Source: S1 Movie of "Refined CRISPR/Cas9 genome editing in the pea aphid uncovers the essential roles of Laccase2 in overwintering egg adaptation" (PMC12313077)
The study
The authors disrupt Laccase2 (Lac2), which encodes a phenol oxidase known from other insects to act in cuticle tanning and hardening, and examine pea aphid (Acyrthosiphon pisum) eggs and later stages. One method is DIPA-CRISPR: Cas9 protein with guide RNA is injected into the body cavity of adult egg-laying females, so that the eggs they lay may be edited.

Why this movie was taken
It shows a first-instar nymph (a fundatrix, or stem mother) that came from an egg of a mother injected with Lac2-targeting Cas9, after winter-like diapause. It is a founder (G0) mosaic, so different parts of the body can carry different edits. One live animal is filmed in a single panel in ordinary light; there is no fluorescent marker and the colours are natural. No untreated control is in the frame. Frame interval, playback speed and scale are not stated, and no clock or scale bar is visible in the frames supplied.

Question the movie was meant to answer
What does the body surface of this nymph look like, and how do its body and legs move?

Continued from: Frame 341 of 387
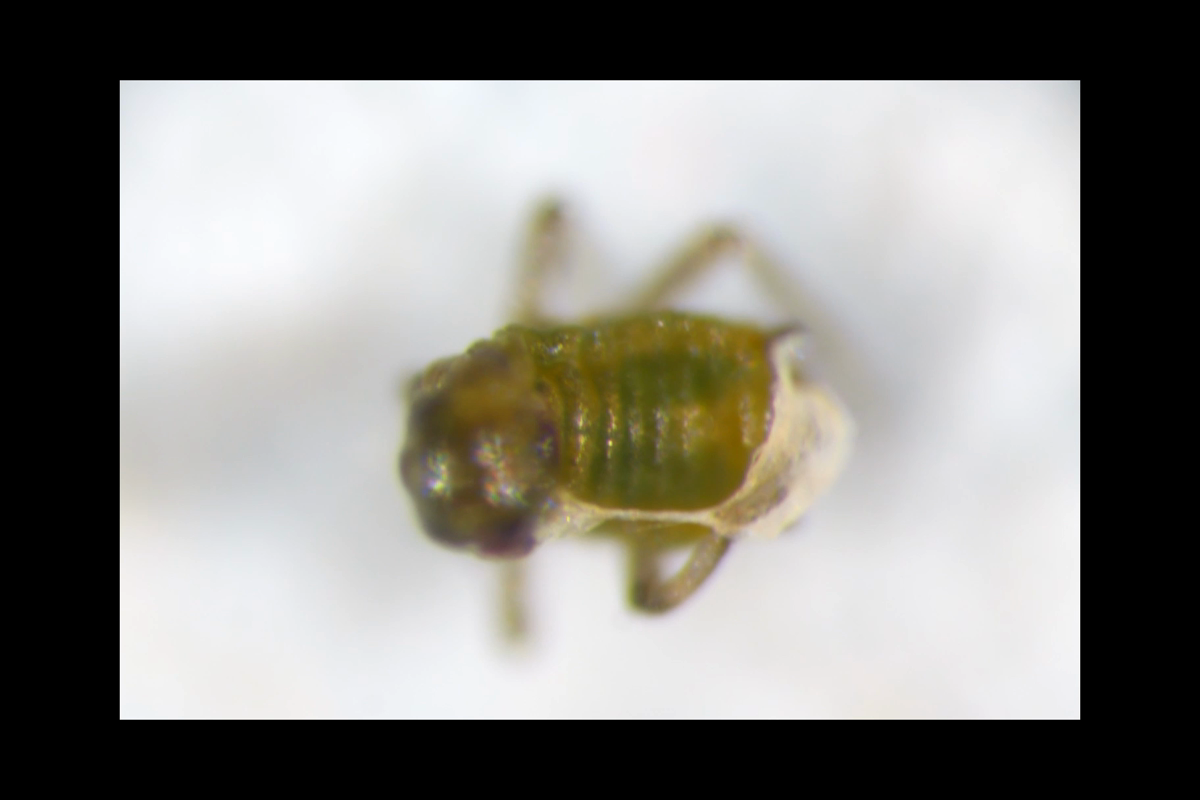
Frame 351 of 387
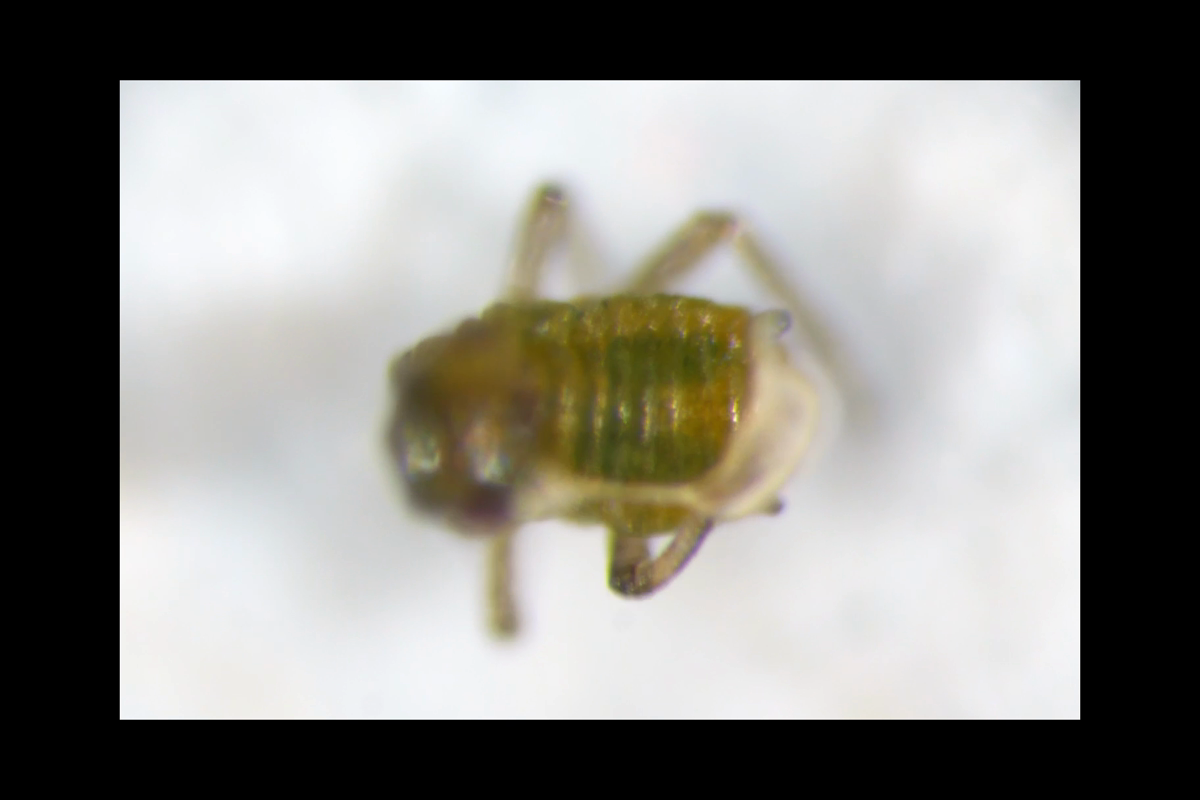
The nymph edges forward over its legs without stepping. The trunk and head move headward by about four per cent of the body length while the opposite front knee hardly moves that way, so that limb ends slightly farther back relative to the body. Leg-base muscles are probably advancing the trunk over it, as in the earlier forward rocking, although a passive sway would look similar. The body also shifts toward the opposite flank by about five per cent. The opposite knees share more than half of that sideways shift and the ground much less, so body and legs lean together and support drift is only a minor part.

Deeper focus shows amber-green body wall below the membrane cord, so the cord crosses the flank rather than marking its lower edge. Dark-tipped projections sharpen at both rear corners, and their pairing again favours cornicles; the one on the opposite side lies just beneath the membrane's curled strand. The near hind knee is darker and creased, and its lower segment stays bowed back toward the membrane, which does not measure its stiffness. The blurring head has not lost pigment.

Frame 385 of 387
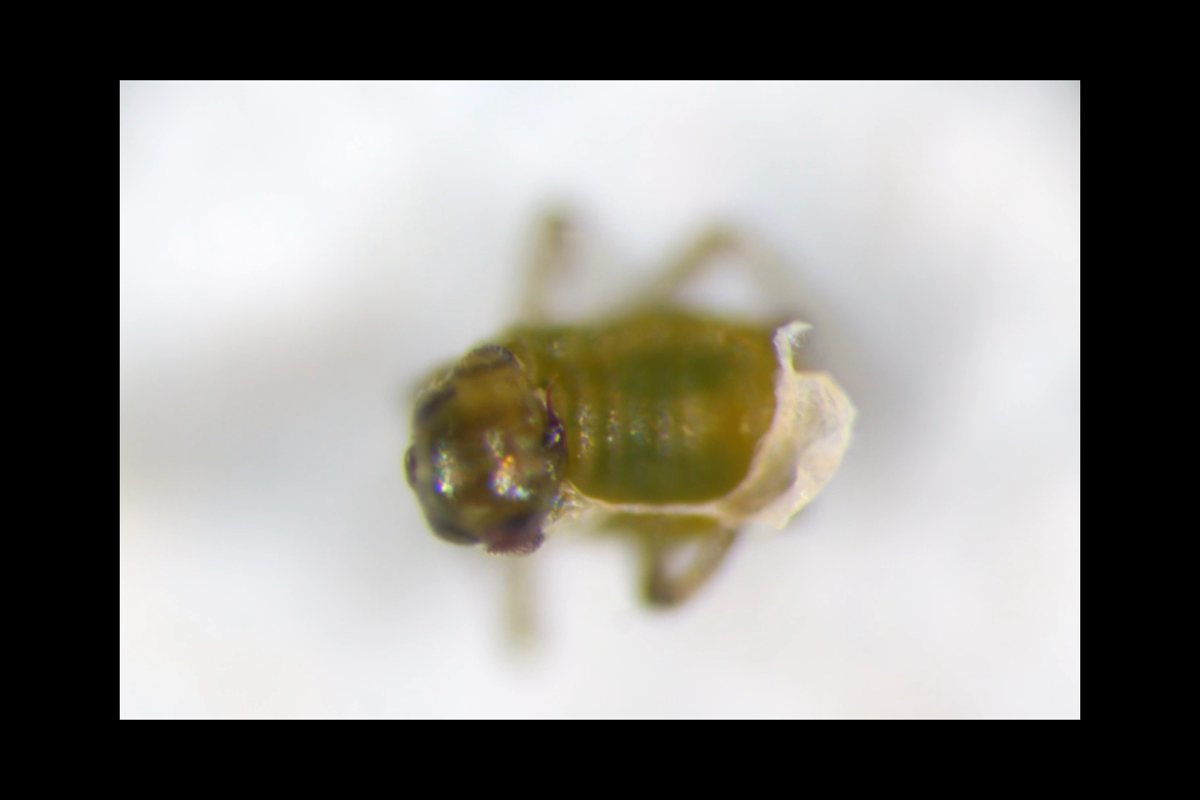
The nymph rocks back again without stepping. Its head, trunk and near hind leg slide tailward by about five per cent of the body length by frame 364, with the head turning about four degrees toward the near flank, return about halfway by 380, and go back again by 385. The opposite knees hardly move tailward, so the opposite front leg regains a more headward slant, largely reversing the last forward edge. The ground stays almost still, so weak leg-base contractions are likelier than a wobbling support. The net shift toward the near flank is shared by the opposite front leg.

Focus returns to the head, where brown, glossy cuticle, dark rim plates and a beaded eye margin are distinct; no new tanning has occurred. The dark spur ends near the crumpled material behind the head. This is probably the egg burster of an embryonic cuticle that cleared the head but stayed caught on the body.

Incomplete shedding is therefore probable, and this far the nymph has swayed many times without walking. Neither is linked to Lac2 by anything in the movie, since weak leg cuticle, tethering by the membrane or general weakness could each prevent a step.

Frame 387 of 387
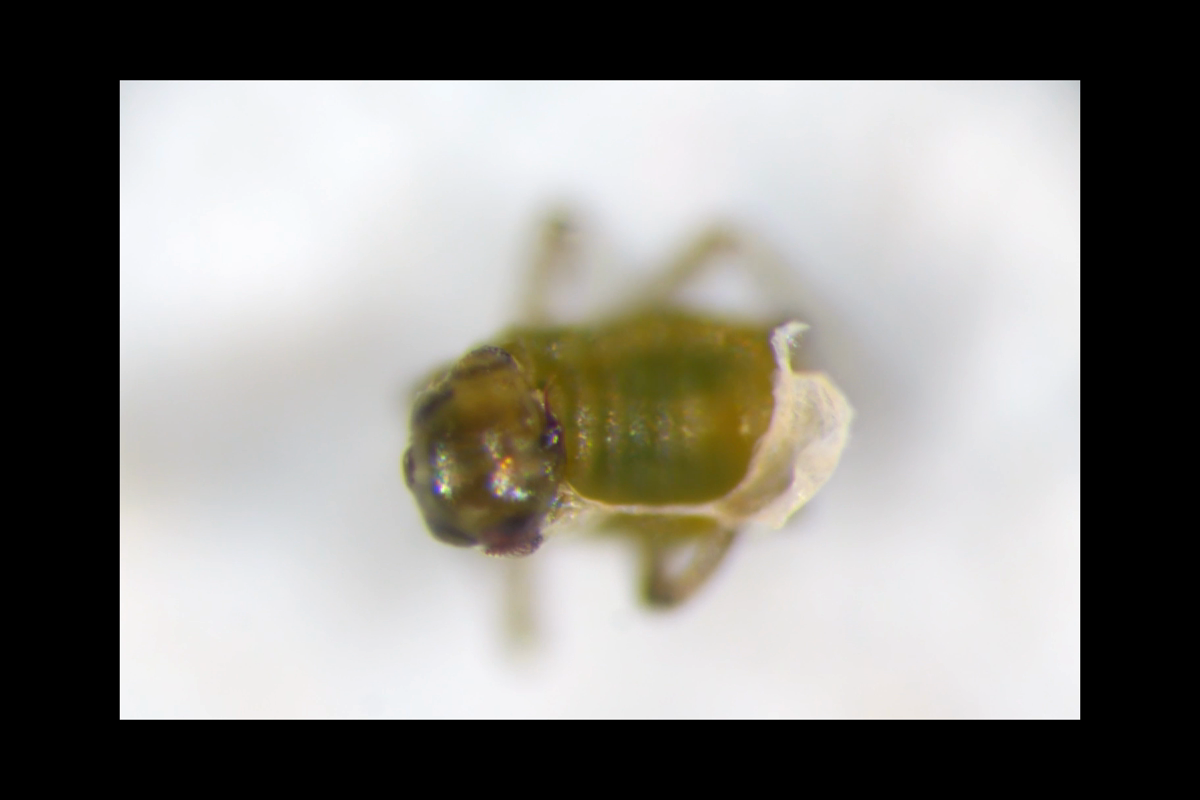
The nymph ends the movie still in place, with no step and no change in its leg bends. Its head, trunk and membrane edge together move headward by a barely visible amount while the opposite knees hardly shift. That is far smaller than the earlier rocking, so it says nothing more about how the movement is driven.

The surface is also unchanged: the head stays brown and glossy with darker rim plates, the trunk pleats keep their spacing, and the membrane still runs from behind the head to the rear cup. Pigmented head and legs argue against a complete loss of tanning across the body, which a mosaic could explain, but they do not measure hardness.

The movie as a whole shows a living nymph that rocks over its legs again and again without walking. Weak leg cuticle, tethering by the membrane, general weakness or simply not trying to walk could each account for that, and an unedited nymph would be needed for comparison.

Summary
The nymph relies on a chitin-protein cuticle that is stiff in plates and leg segments, so muscles have something to pull against, and flexible at joints and between body segments. In other insects Laccase2 crosslinks and darkens the stiff parts; in whitefly nymphs its knockdown leaves the cuticle thinner and fragile (PMC9144992). Here the nymph rocks back and forth over its legs from start to end and takes no visible step. The larger swings reach about a tenth of the body length: tailward at frames 23 and 76, headward from 232 to 252, with many between (122, 130, 144, 171, 263, 275, 295, 364). A tailward swing often turns the head about five degrees toward the flank with the bent hind leg, and the headward swing undoes it. The ground stays nearly still, so this is not camera or support drift. The opposite knees lag or counter-move and the near-side legs ride with the trunk. Leg-base muscles probably drive it, though air movement or a touch is not excluded. The size jump at frame 105 is a magnification change, and the sideways jerk at 330 may be exaggerated by lost frames. No progressive tanning is visible, and a thin membrane stays wrapped around the rear from frame 1 to 387.

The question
The movie answers this largely by description. The head cuticle is brown and glossy with darker rim plates (frames 252, 385, 387), the trunk is paler and regularly pleated (228, 312, 329), and the legs are lightly pigmented with darker knees (208, 228). A crumpled membrane clings from behind the head to the rear. No sharply bounded pale clone is evident. The body rocks and turns repeatedly; leg bases move, knees keep their bends, and no leg cycles through a step. The opposite hind foot holds its place on the ground while the body moves over it (about 199–224). Without timing, an unedited nymph or a genotype, the movie cannot show whether the colour is abnormal, the leg cuticle soft or the movement impaired, nor whether Lac2 loss is responsible.

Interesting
First, the rocking may be an attempt to walk or to work free in which one side holds and the other does not push. At least one opposite foot is planted, while both near-side legs are carried with the trunk, which would turn effort into a pivot. I am confident of the motion, less so of its purpose. Filming edited and control nymphs from the side, with known timing, would show which feet bear load.

Second, the clinging membrane is probably embryonic cuticle that cleared the head but not the abdomen, and the dark spur behind the head may be its egg burster. I am fairly confident it is a membrane, less so of its identity. Shedding could fail through weakness or a cuticle defect; hatching films with histology of the membrane would test this.

Third, the near hind leg differs from its partner. Its knee is dark and creased and its lower segment bows back to the membrane cup (193, 228, 351), whereas the opposite hind leg is straight (208). It could be tethered, deformed because its cuticle is soft, or seen at an angle; no attachment or tug is visible. Freeing the membrane and filming again, with stiffness measurements and sequencing of separate body parts, would help distinguish these.

